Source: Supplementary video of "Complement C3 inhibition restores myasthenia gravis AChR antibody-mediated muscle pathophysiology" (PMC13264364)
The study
The authors grow primary human skeletal muscle myoblasts, differentiate them into myotubes, and use live calcium imaging to study signalling through nicotinic acetylcholine receptors and what patient sera, receptor antibodies and a complement inhibitor do to it.

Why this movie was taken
The text cites it with the basic test of the cells' response to carbamoylcholine (CCh), a stable acetylcholine-like agonist, perfused in sequential applications of increasing concentration (5 nM to 5 mM). Myotubes differentiated for 7 days were loaded with the calcium indicator Fluo-8H (green, brighter when calcium rises). Single panel; confocal, 10x objective. By the methods, one image every 2.5 s with about 3 min of baseline before drug. No clock or drug label is visible in the two frames seen, so the doses shown and their timing are unsure. A white scale bar is present, its length not stated for the movie.

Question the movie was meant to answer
Does calcium in the myotubes change when CCh is applied, in which cells, and how does any change depend on dose and time?

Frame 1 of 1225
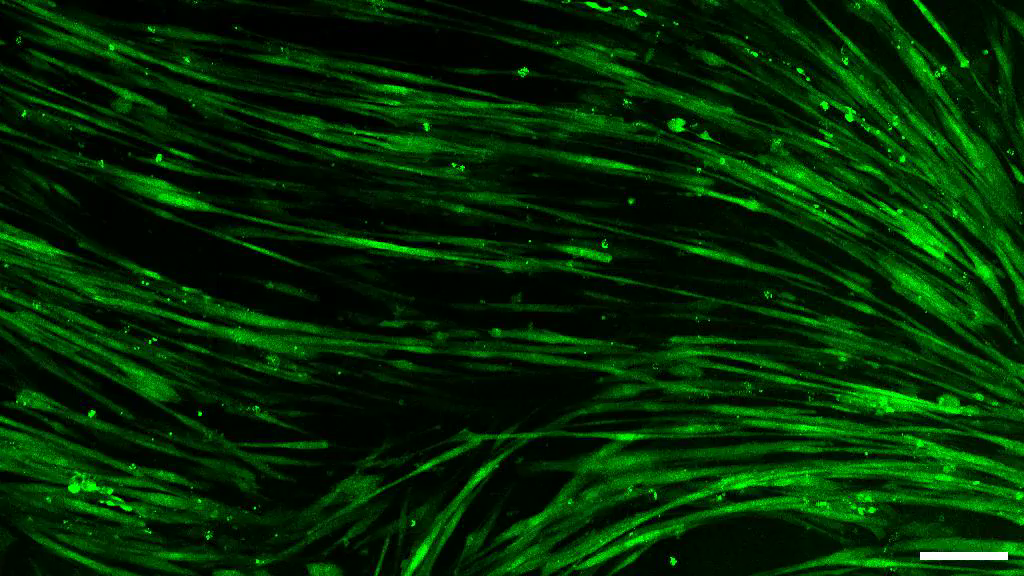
Human myoblasts have fused over seven days into long, multinucleated myotubes, which lie in aligned bundles that sweep together on one side of the field and leave cell-poor gaps between them. In muscle generally, agonist binding opens nicotinic receptors, cations enter and depolarise the membrane, and the voltage sensor Cav1.1 then triggers RyR1 to release calcium from the sarcoplasmic reticulum; SERCA pumps it back. Some calcium can also enter through the receptors themselves, though the fetal type that nerve-free myotubes probably carry passes less of it than the adult type (PMC7506097), so store release probably supplies most of any rise. Rising CCh doses will test this whole chain. Because CCh resists acetylcholinesterase, it persists while perfused, so receptor desensitisation may come to oppose activation.

The myotubes now appear to be at rest, presumably in the drug-free baseline: Fluo-8H gives a low to moderate signal along most of them, with no bundle-wide flare. A few myotubes, such as the one crossing the middle of the close-up, are brighter along part of their length. With a single-wavelength dye this could reflect thickness or loading as easily as higher calcium, so each cell must be judged against its own baseline. The small, intensely bright rounded bodies are probably dying cells or debris, and thin, dim cells between bundles may be unfused myoblasts or slender myotubes.

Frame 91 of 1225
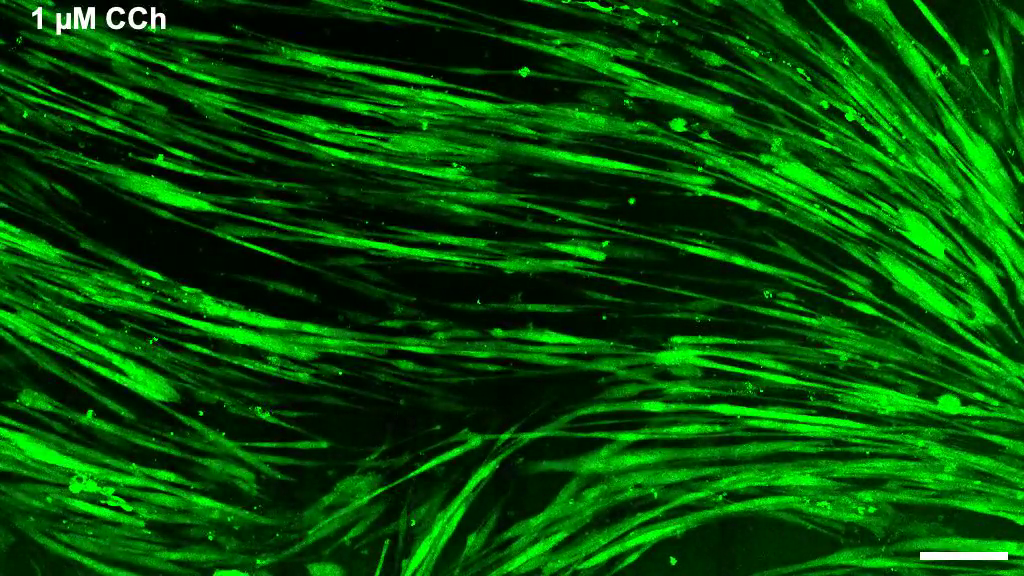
Carbamoylcholine at 1 µM, the first dose labelled, now raises calcium in most of the myotubes. Some were already active: before any label, a long central myotube flared twice and a few others once, probably spontaneously. After the label a broad upper-bundle myotube and one among the swept bundles flared ahead of the rest, and about 31 images in, roughly 78 s at 2.5 s per image, the shared rise reached half its height. Every cell brightened slowly before the drug, probably from focus or dye, but dim slender cells change much less during the shared rise, so that rise is calcium.

The lag and staggered start probably reflect drug wash-in plus cell-to-cell differences in receptor number and excitability. Brightening along long stretches of single myotubes fits depolarisation spreading along the membrane and releasing stored calcium, though entry through the receptors could contribute. Several broad swept myotubes saturate the display, hiding their true peak, while the lower arching bundle rises more modestly, perhaps with fewer receptors or less mature release machinery.

Most cells keep their length, but one blunt-ended central myotube has begun to pull its free end back slowly. The creep started before the shared rise, so weakening attachment or slow tension is likelier than a twitch.

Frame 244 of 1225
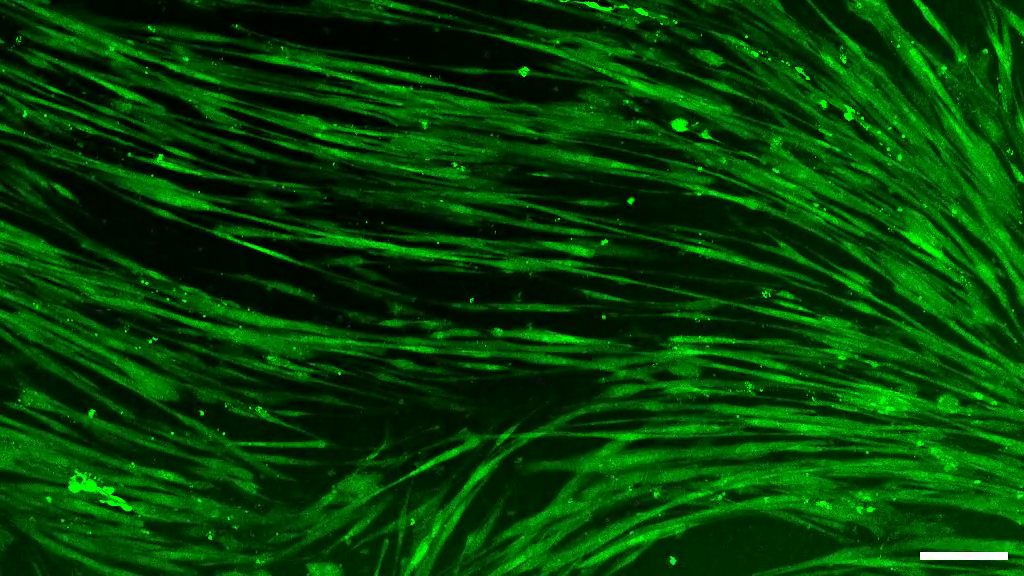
The myotubes are bringing calcium back down, and the fall begins while the 1 µM label is still showing. The steepest drop follows the flare, a slower decline follows, and a further step down comes about 33 images after the label disappears, after which the cells sit near rest. Dim slender cells fall much less over the same time, so most of the loss is calcium.

Decay under continued agonist suggests that release is being curtailed as SERCA refills the stores. Receptor desensitisation is one candidate, but sustained depolarisation inactivating Cav1.1 or sodium channels, or partial store depletion, would look similar. Washout probably completes the recovery.

One short spindle-shaped cell in the upper bundles flares to display saturation after the label has gone and stays bright for at least 21 images, about 50 s, while its neighbours stay quiet. It hardly rose under 1 µM, so its calcium store works but its link to nicotinic receptors is weak, and it may be an unfused or immature cell. The long central myotube that flared before the drug flares again, so intrinsic discharge seems likelier than residual CCh. The blunt-ended central myotube goes on retracting, now by about a fifth of the scale bar, with no jump during the calcium rise or fall.

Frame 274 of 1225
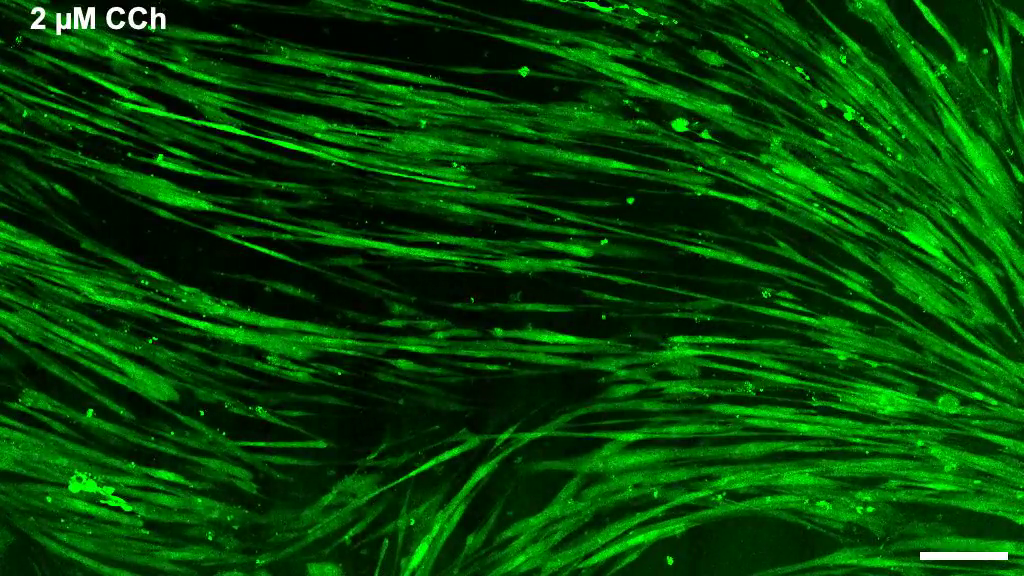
The myotubes respond to carbamoylcholine again, and calcium is just starting to climb under 2 µM. As with the first dose, they stay near rest for most of the time after the label appears. Fluo-8H then brightens in many cells over the last few frames, while gaps barely change. This similar delay fits drug wash-in before receptors reach an effective occupancy.

The rise is uneven: one slender myotube in the upper bundles lights up along a long stretch, and broad myotubes in the left-hand and swept bundles brighten, while many neighbours lag. Such whole-length brightening again fits spreading depolarisation and store release. The cells have therefore recovered at least part of their receptor function and releasable calcium, so any earlier desensitisation or depletion was not complete.

A broader upper-bundle myotube flared alone about 15 images after the label and has already dimmed. It also led the field at about the same delay under 1 µM, so it may fire at the first trace of agonist, although chance discharge is possible. Because the shared response is still building, its peak cannot yet be compared with that at 1 µM.

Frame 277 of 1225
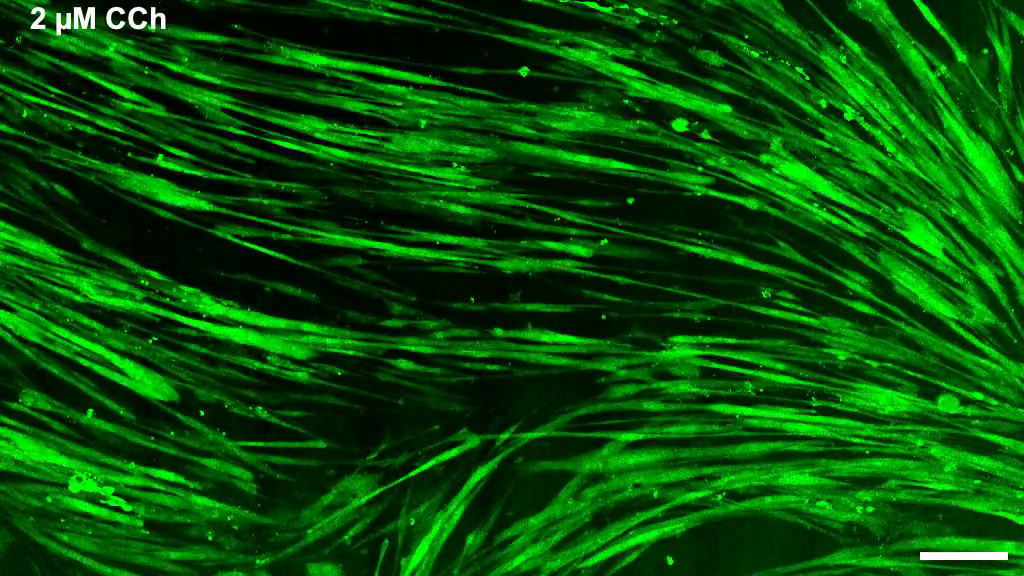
Calcium is now climbing steeply in the myotubes under 2 µM carbamoylcholine, as the scattered start becomes a response shared across the bundles. Over three images, about 7.5 s if each movie frame is one acquisition, Fluo-8H brightens most in the broad left-hand myotubes and in several of the swept bundles. Thin neighbours and the lower arching bundle gain less. Broad cells brighten along most of their visible length, without an obvious slow front, which fits rapid membrane depolarisation triggering store release, although receptors opening all along the cell could look the same.

The slender upper myotube that flared early has already dimmed while its neighbours rise, so its flare was not the start of a sustained response. It lasted at least six images, some 15 s, which is too long for one action potential; a short burst of firing or a single bout of store release, ended by SERCA uptake, fits better. This cell scarcely changed under 1 µM, so the flare may be spontaneous rather than drug-evoked. Desensitisation seems a less likely cause of its end, since other cells are still activating.

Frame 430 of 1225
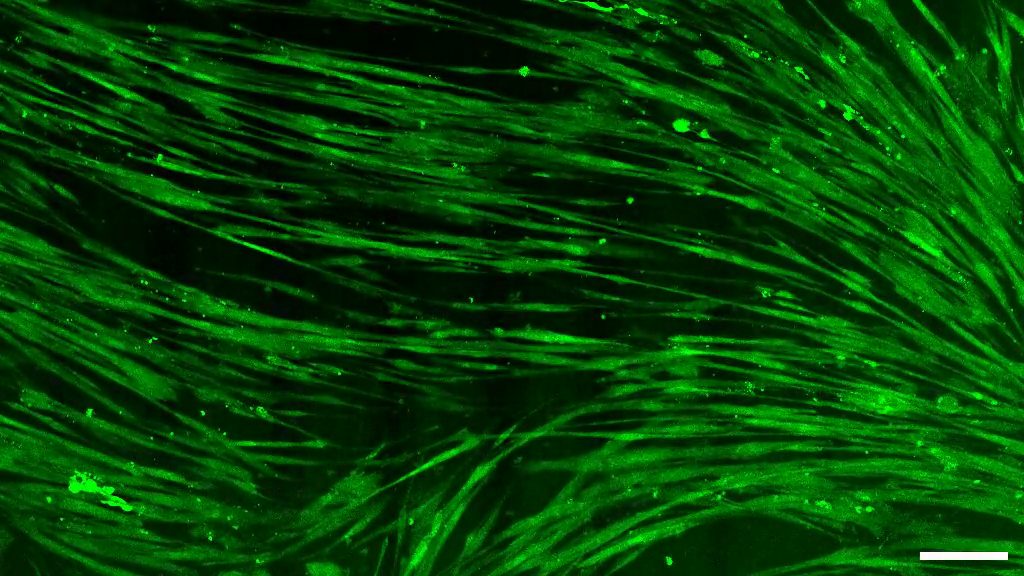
The myotubes hold raised calcium through much of the 2 µM carbamoylcholine exposure, then clear it. About 25 images into the response, with the label still on, most broad left-hand and swept myotubes have slipped only a little below display saturation. The lower arching bundle has brightened further, so its cells respond later rather than only weakly. A broad myotube near the left-hand debris is already dimming, showing that some cells limit their own response under agonist, by desensitisation, Cav1.1 inactivation or store depletion.

After the label goes, Fluo-8H falls across the field. Many cells drop most steeply about 30 images later, roughly 75 s, and then stay low, as expected if drug lingers in the chamber before SERCA and membrane extrusion win. Dim slender cells fall far less.

During recovery the long central myotube that was active before the first dose discharges twice, about nine images apart, along its whole visible length, and one upper-bundle myotube flares as well, while most neighbours stay quiet. Such recurrence in one cell points to intrinsic excitability and shows that its release machinery remains usable. Saturation prevents comparing peaks with 1 µM.

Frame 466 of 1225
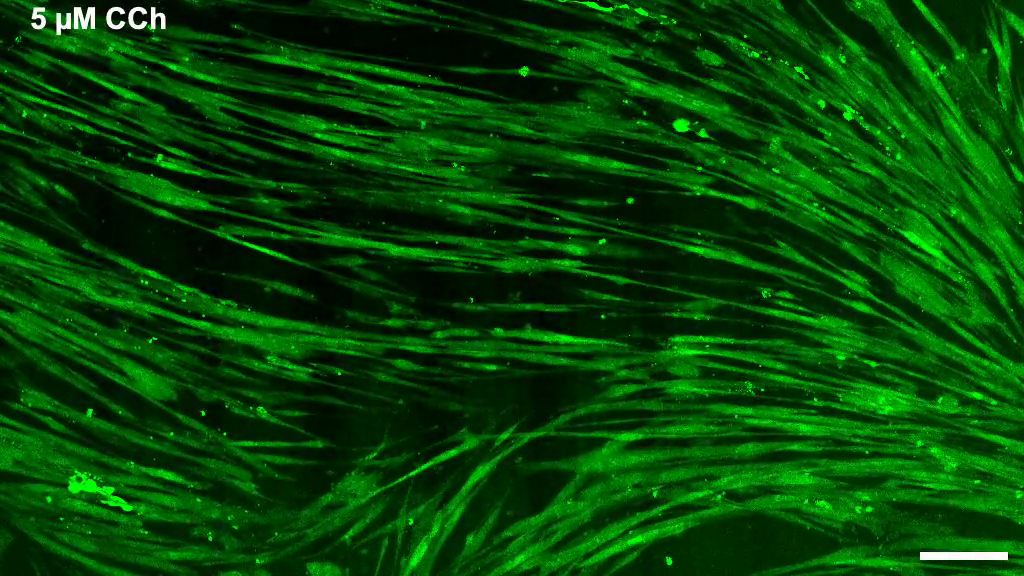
The myotubes stay near rest for most of the time after the 5 µM carbamoylcholine label appears, and the shared response has not yet developed. At least 24 images into the labelled exposure, about a minute if each movie frame is one acquisition, Fluo-8H is nearly unchanged in the central bundles and lower arch. Only in the latest image do some thin upper-left myotubes and parts of the swept bundles look slightly brighter, which may be the first calcium rise but is too small to be sure of.

A quiet period has now followed the label at all three doses, which supports drug wash-in as its main cause, since slow activation of the receptors themselves should shorten as dose rises. One broad upper-bundle myotube brightens for a few images about six images after the label and then fades while its neighbours stay quiet. It is the same cell that flared alone some 15 images after the 1 and 2 µM labels. It may be unusually sensitive to the first trace of agonist, but the varying delay leaves spontaneous discharge open. The low, stable calcium gives this dose a usable baseline, but cannot show whether all receptors have recovered from desensitisation.

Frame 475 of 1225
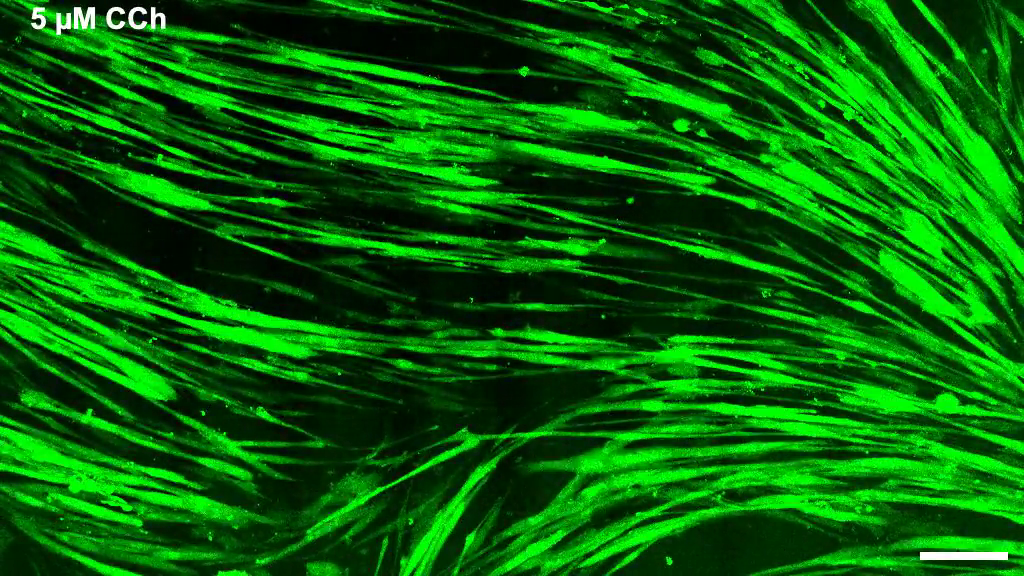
The myotubes now respond to 5 µM carbamoylcholine together, and the faint brightening seen last time was the real start of this rise. Over nine images, about 22 s if each movie frame is one acquisition, Fluo-8H climbs first in the broad left-hand and swept myotubes. It rises most steeply in the middle of the interval, then pushes many of them to display saturation, while debris stays constant.

The calcium builds over several images rather than flashing, which suggests that release and entry keep outpacing SERCA, perhaps through sustained depolarisation or repeated firing too fast to resolve here. Broad myotubes again brighten along long stretches, including a blunt club-shaped end, with no clear travelling front or shortening.

The lower arching bundle joins within this interval, though less intensely, so its cells clearly have working receptors. Some slender cells bordering the gaps barely respond and may be immature or unfused. The two lower doses evidently left no complete desensitisation, but saturation hides whether this peak is larger.

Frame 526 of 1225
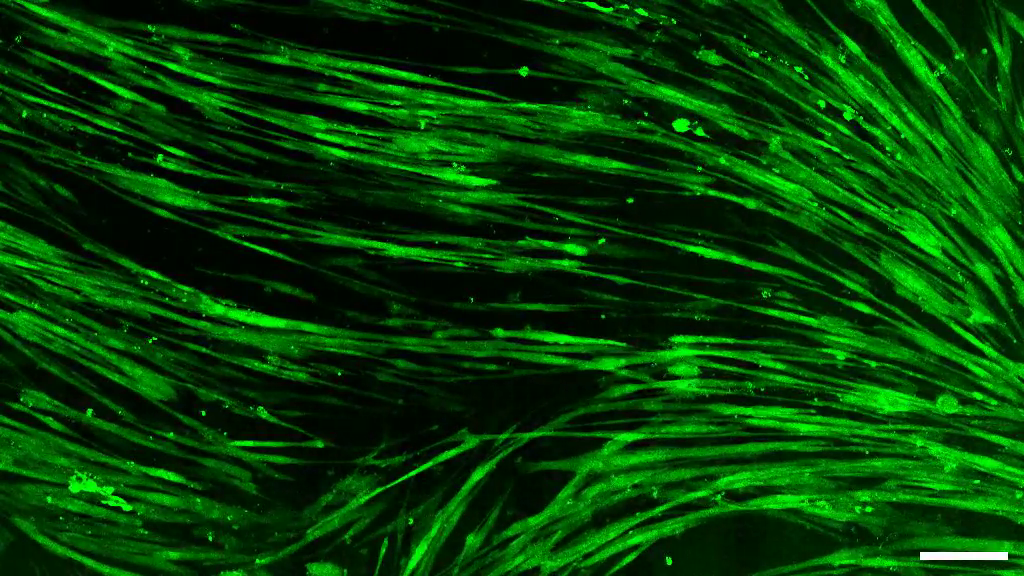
The myotubes bring calcium down while 5 µM carbamoylcholine is still labelled, and sooner than before. The broad left-hand cells, including the club-ended one, leave saturation within about 17 images of the last note and drop to moderate signal by about 26, then slow before the label goes. At a similar point after onset under 2 µM most such cells were still near saturation. Dim, non-responding cells lose only about a quarter of their signal over the whole interval, so a little of the fall may be imaging, but most is calcium.

A faster fall at higher agonist fits receptor desensitisation, which in other work speeds up at high agonist (PMC8366537). Cav1.1 inactivation or stores left partly empty by earlier doses could also explain it, since doses were not given to fresh cells. The slowing suggests a residual drive balanced by SERCA.

The lower arching bundle holds its calcium longer and declines mainly late. One broad myotube edging the left-hand bundle also stays bright, as does a central myotube with a tapered end, so decay differs between neighbours. About half of the average recovery comes before the label disappears.

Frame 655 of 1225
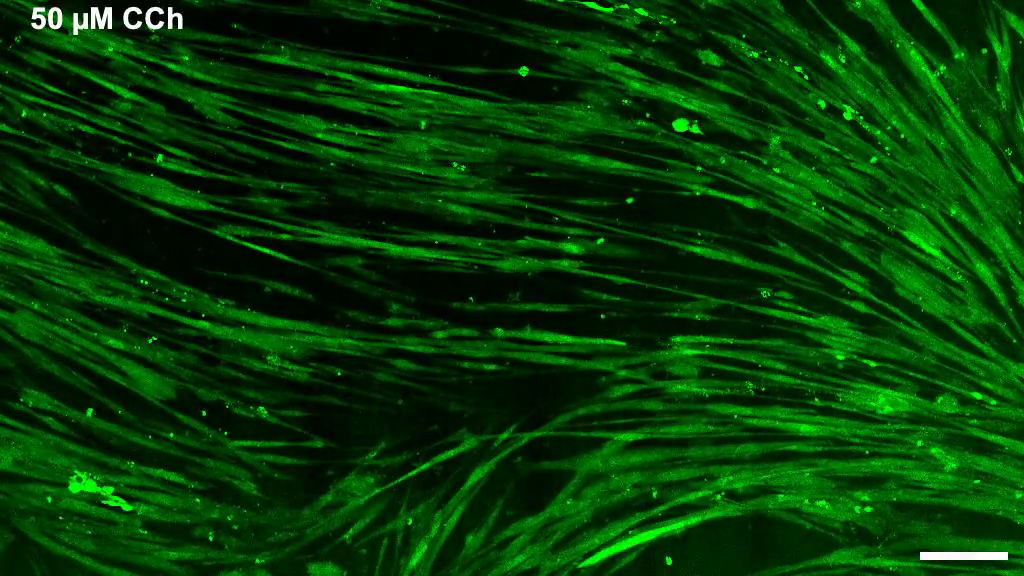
The myotubes finish clearing calcium after 5 µM carbamoylcholine and settle to rest. Most of the fall comes in the first 40 or so images. Its steepest part falls about 33 images after the label disappeared, when the broad myotube edging the left-hand bundle and the tapered central myotube, which had held out, drop abruptly. Cells that had kept different calcium levels thus let go at nearly the same time, as expected if washout then removed a residual drive and let SERCA and membrane extrusion restore resting calcium. Fluo-8H then stays nearly level.

One long, thin upper-bundle myotube flares along its length while its neighbours stay quiet, returns to rest, and brightens more weakly later. A recurring discharge confined to one cell during washout suggests intrinsic excitability and little electrical coupling to its neighbours.

The 50 µM label has now appeared, within the last 22 images. Thin upper-bundle stretches flicker soon after it, but no shared response has begun. A single myotube in the lower arching bundle has just become intensely bright; it may be an early responder or another spontaneous discharge. The rest start from a low baseline, although receptor availability and store filling remain unseen.

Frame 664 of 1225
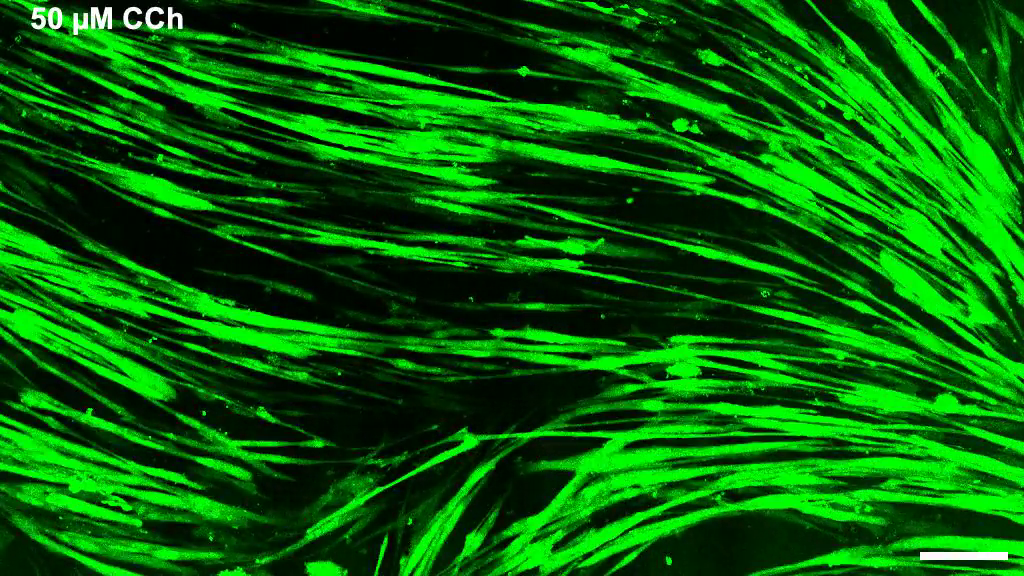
The myotubes mount a fast, nearly field-wide calcium response to 50 µM carbamoylcholine. The left-hand and swept bundles, including the club-ended myotube, brighten first. Within about four more images, or 10 s if each movie frame is one acquisition, many broad cells saturate the Fluo-8H display; then the rise flattens, partly because further gain is hidden. Dim cells that did not respond stay level through the rise, so it is not a general gain in brightness. The single arching-bundle myotube that brightened first stays bright as its neighbours join, so it was probably an early responder rather than a chance discharge.

The lower arching bundle again follows about two images later, but much of it now nears saturation, whereas it was less intense early under 5 µM. Higher receptor occupancy probably brings more of its cells to the depolarisation needed for store release. The strong response also shows that earlier doses left ample receptors and releasable calcium. A few slender cells in the gaps remain dim, probably lacking mature receptors or release machinery. No clear shortening or travelling front appears, and saturation still prevents peak comparison.

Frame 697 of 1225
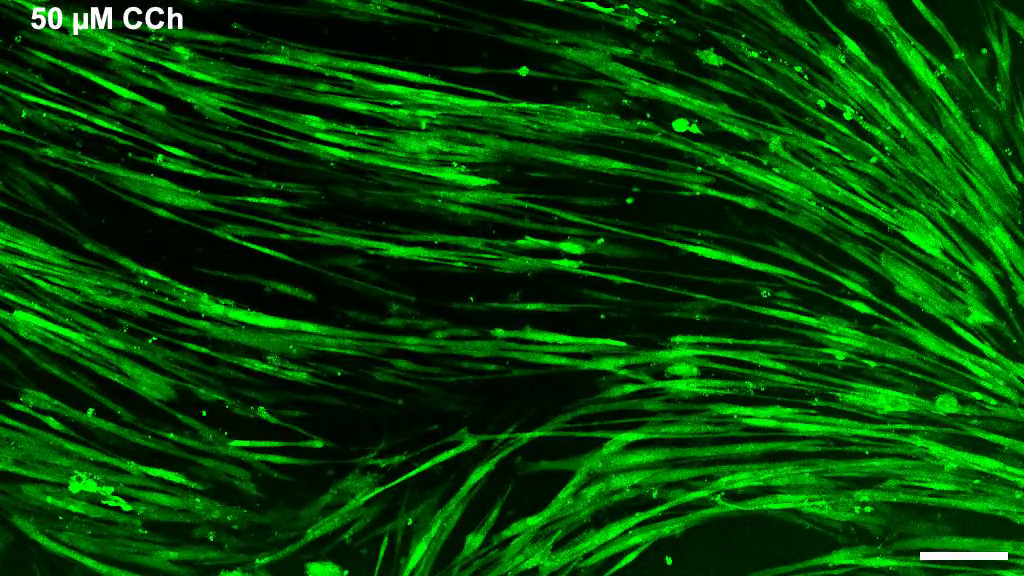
The myotubes are already clearing calcium while 50 µM carbamoylcholine is still labelled, so the strongest response so far is also cut short early. The fall starts at once: the club-ended and neighbouring left-hand myotubes leave Fluo-8H saturation within about 11 images and reach moderate signal by about 17, somewhat sooner than under 5 µM, then decline more slowly. Dim, non-responding cells change little over the same time, so neither bleaching nor focus loss explains the fall.

Earlier decay with each higher dose, from 2 to 5 to 50 µM, is what faster receptor desensitisation would produce. Cav1.1 inactivation or partial store depletion after a larger release remains possible, and dose is confounded with exposure history.

The lower arching bundle again falls slightly later, although it too reaches moderate signal. The broad myotube edging the left-hand bundle stays bright, as it did under 5 µM, and so does the tapered central myotube, so slow clearance seems a stable trait of those cells, perhaps through weaker SERCA uptake or slower desensitisation.

